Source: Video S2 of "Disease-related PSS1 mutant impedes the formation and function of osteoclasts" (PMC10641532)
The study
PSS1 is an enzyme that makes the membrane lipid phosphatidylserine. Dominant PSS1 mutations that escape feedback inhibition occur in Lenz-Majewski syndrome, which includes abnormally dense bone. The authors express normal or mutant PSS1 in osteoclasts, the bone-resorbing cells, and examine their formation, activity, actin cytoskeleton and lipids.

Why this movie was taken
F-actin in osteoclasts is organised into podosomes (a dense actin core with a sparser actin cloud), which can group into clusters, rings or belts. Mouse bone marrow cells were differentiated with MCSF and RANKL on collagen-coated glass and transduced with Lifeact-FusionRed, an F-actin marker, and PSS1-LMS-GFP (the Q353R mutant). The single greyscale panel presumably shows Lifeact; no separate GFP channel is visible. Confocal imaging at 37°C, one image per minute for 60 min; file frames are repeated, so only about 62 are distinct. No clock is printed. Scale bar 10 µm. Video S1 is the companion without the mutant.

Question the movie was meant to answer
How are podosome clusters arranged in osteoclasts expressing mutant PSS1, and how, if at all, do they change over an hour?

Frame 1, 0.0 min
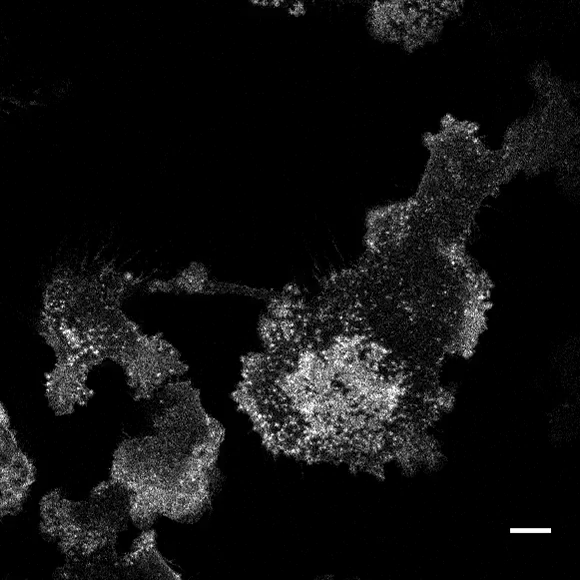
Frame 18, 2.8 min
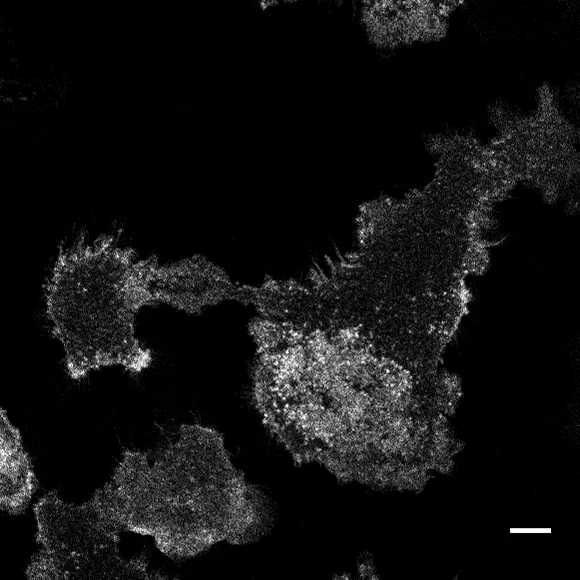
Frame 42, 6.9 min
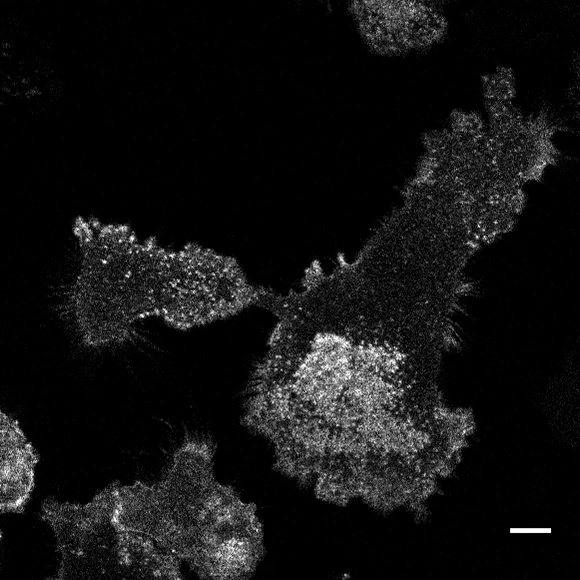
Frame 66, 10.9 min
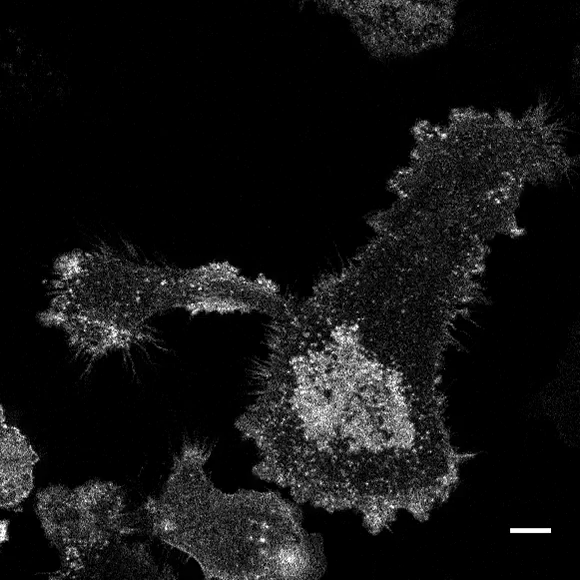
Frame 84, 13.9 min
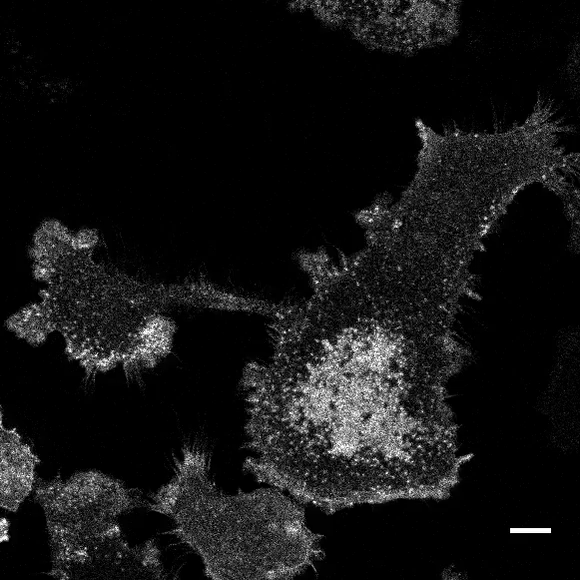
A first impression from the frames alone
One podosome cluster keeps its place for an hour while its cores are replaced within minutes. Seen: a dense, filled Lifeact patch stays in the same part of the cell throughout. It frays, clefts (about 21-24 min), splits (56 min) and rejoins (59 min), but never opens into a ring or belt. Earlier notes measured near-complete renewal of the core pattern in about 3 min, yet 53% overlap of the dense area after 10 min, against 18% in the companion cell. The margins beside it move 5-10 µm without carrying it along. Inference: something outlasting single podosomes marks this area, such as adhesion, a phosphatidylserine-rich membrane domain, a microtubule or nuclear landmark, or a myosin-linked actin cloud. If mutant PSS1 changes where new cores form rather than how long each lasts, that would be a specific mechanism. This is one cell per condition, and GFP is not shown.

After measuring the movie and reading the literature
Mutant osteoclast's actin patch stays while contents change
In one bone-resorbing cell carrying a disease form of a lipid-making enzyme, a large patch of actin feet stays in roughly the same area for an hour although its fine pattern changes within about three minutes, which the authors already described in outline.

What cannot be tested comes first. There is one live mutant cell and one control, GFP is not displayed, and nothing marks integrins, lipids or nuclei. The cause of the persistence is not visible.

The observation itself stands. In 61 of 61 images the largest podosome field covers more than half of one core area, without any tracking. The tracked patch overlaps itself by 71% after 10 min, 58% after 30 and 37% after 60. It also shifts 10.6 µm, so it keeps its neighbourhood and not its exact place. It frays and splits. It never becomes a ring: the largest hole is 7% of its area, although its rim is brighter than its centre in 17 of 61 images.

The control cell differs. Under one segmentation its overlap at 5-30 min is 0.12-0.23, near chance, against 0.53-0.65. Size does not explain it: 0 of 22 control episodes above 200 µm2 keep half their area for 5 min. In the mutant cell, 3 of 44 satellite episodes do, but most satellites sit at the moving margin, and the few interior ones keep more (0.19), so this comparison is weaker than it looks.

Inside the patch the fine pattern is lost by 3 min. It fades somewhat faster than in the control's large clusters (0.11 against 0.22 at 2 min). Normal actin turnover is therefore the paper's FRAP result, not something this movie shows, and replacement cannot be told from jostling at one image per minute. Smoothed density dips at 4 min in both cells; a 5-8 min podosome oscillation is already known in immune cells.

The interpretation is partly supported. Something outlasting the cores fits this cell. An integrin framework is the best precedent, from dendritic cells. A nuclear or microtubule landmark stays open; a general phosphatidylserine patch is less likely because the probe pattern is unchanged.

The main result is in the source paper: mutant podosomes remain near their formation site, with this cell shown in Fig. 2D and larger, fewer clusters counted in fixed cells. Example cells with an inactivating second mutation lack the abnormal clusters, and Src and PLCγ2 phosphorylation is not suppressed. Those data tie the mutation to cluster size and number, not to how long a cluster lasts.

New here are only numbers and a weak lead: the zone may fail to clear while local rise and fall continue. Faster imaging of several GFP-positive and control cells, with integrin and nuclear labels, would test it.

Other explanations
1) Size alone raises overlap: the patch is about twice the largest S1 cluster (medians 514 and 234 µm2), but 0 of 8 S1 episodes >300 µm2 persist. These episodes are few and brief (longest 2 images), so size is not perfectly matched. 0.1.
2) Cell-to-cell or maturation differences: 1 cell per condition, GFP not shown. Fixed cells favour the mutation for cluster size and number but say nothing about persistence. 0.3 for persistence.
3) Central position rather than the mutation: satellites are mostly marginal and the 16 interior cluster-frames keep more (0.19 against 0.05). Against, S1 clusters more than 5 µm from the edge keep only 0.11, though 21 of 203 single cluster-frames keep more than half. 0.15.
4) Phosphatidylserine-rich patch as anchor: probe pattern and PS level unchanged in the paper; acyl-chain composition does change, so a species-specific domain is not excluded. 0.1.
5) Nuclear or microtubule landmark: nuclei lie beside many abnormal clusters in Figs 2A, 5E and S5, but are invisible in the movie. 0.2.
6) Focus or illumination artefact: cores are resolved and the patch survives dim spells. S2 drift unmeasured. 0.03.

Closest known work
Nearest: PMC10641532 (opened; source), same cell and same conclusion in words. Left as new: only the numbers (overlap, drift, core-pattern loss) and the 4-min dip.
PMC4179490 (opened, passages): dendritic-cell clusters; long-lived beta2 integrin framework, actin cores of 196 s, return at about 17% of sites and more often adjacent. Same logic, other cell, no lipid mutant.
PMC10202956 (opened, passages): immune-cell podosome intensity oscillates with a 5-8 min period, so the 4-min dip is of a known kind; no osteoclast mutant.
PMC5062568 (opened, passages): correlated flow within clusters over 6-8 µm and up to 15 min; no hour-long anchoring.
PMC5979552 (opened, passages): osteoclast review; core turnover and cluster-ring-belt sequence.
PMC8196221 (opened, one passage): Src-null osteoclasts lack belts; cluster persistence not seen there. PMC1779809, PMC5070766 (opened): returned passages not informative on cluster lifetime.

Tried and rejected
Whole-cell Otsu segmentation merges margins with the patch. Patch-area periodicity: nothing clear; margin and arm share no clear period with the patch. S2 drift from debris: unusable. Unmatched background comparison 0.9% against 55%: replaced by the matched one. "Inner turnover at the normal rate" from the movie: withdrawn, since correlation at 2 min is lower than in S1. The satellite comparison as proof that the rest of the cell is normal: weakened, since most satellites are marginal. Core tracking not attempted: dense cores are ambiguous at 1-min spacing. Not possible here: more cells, GFP, integrin, PS or nuclear labels, Arp2/3 washout.

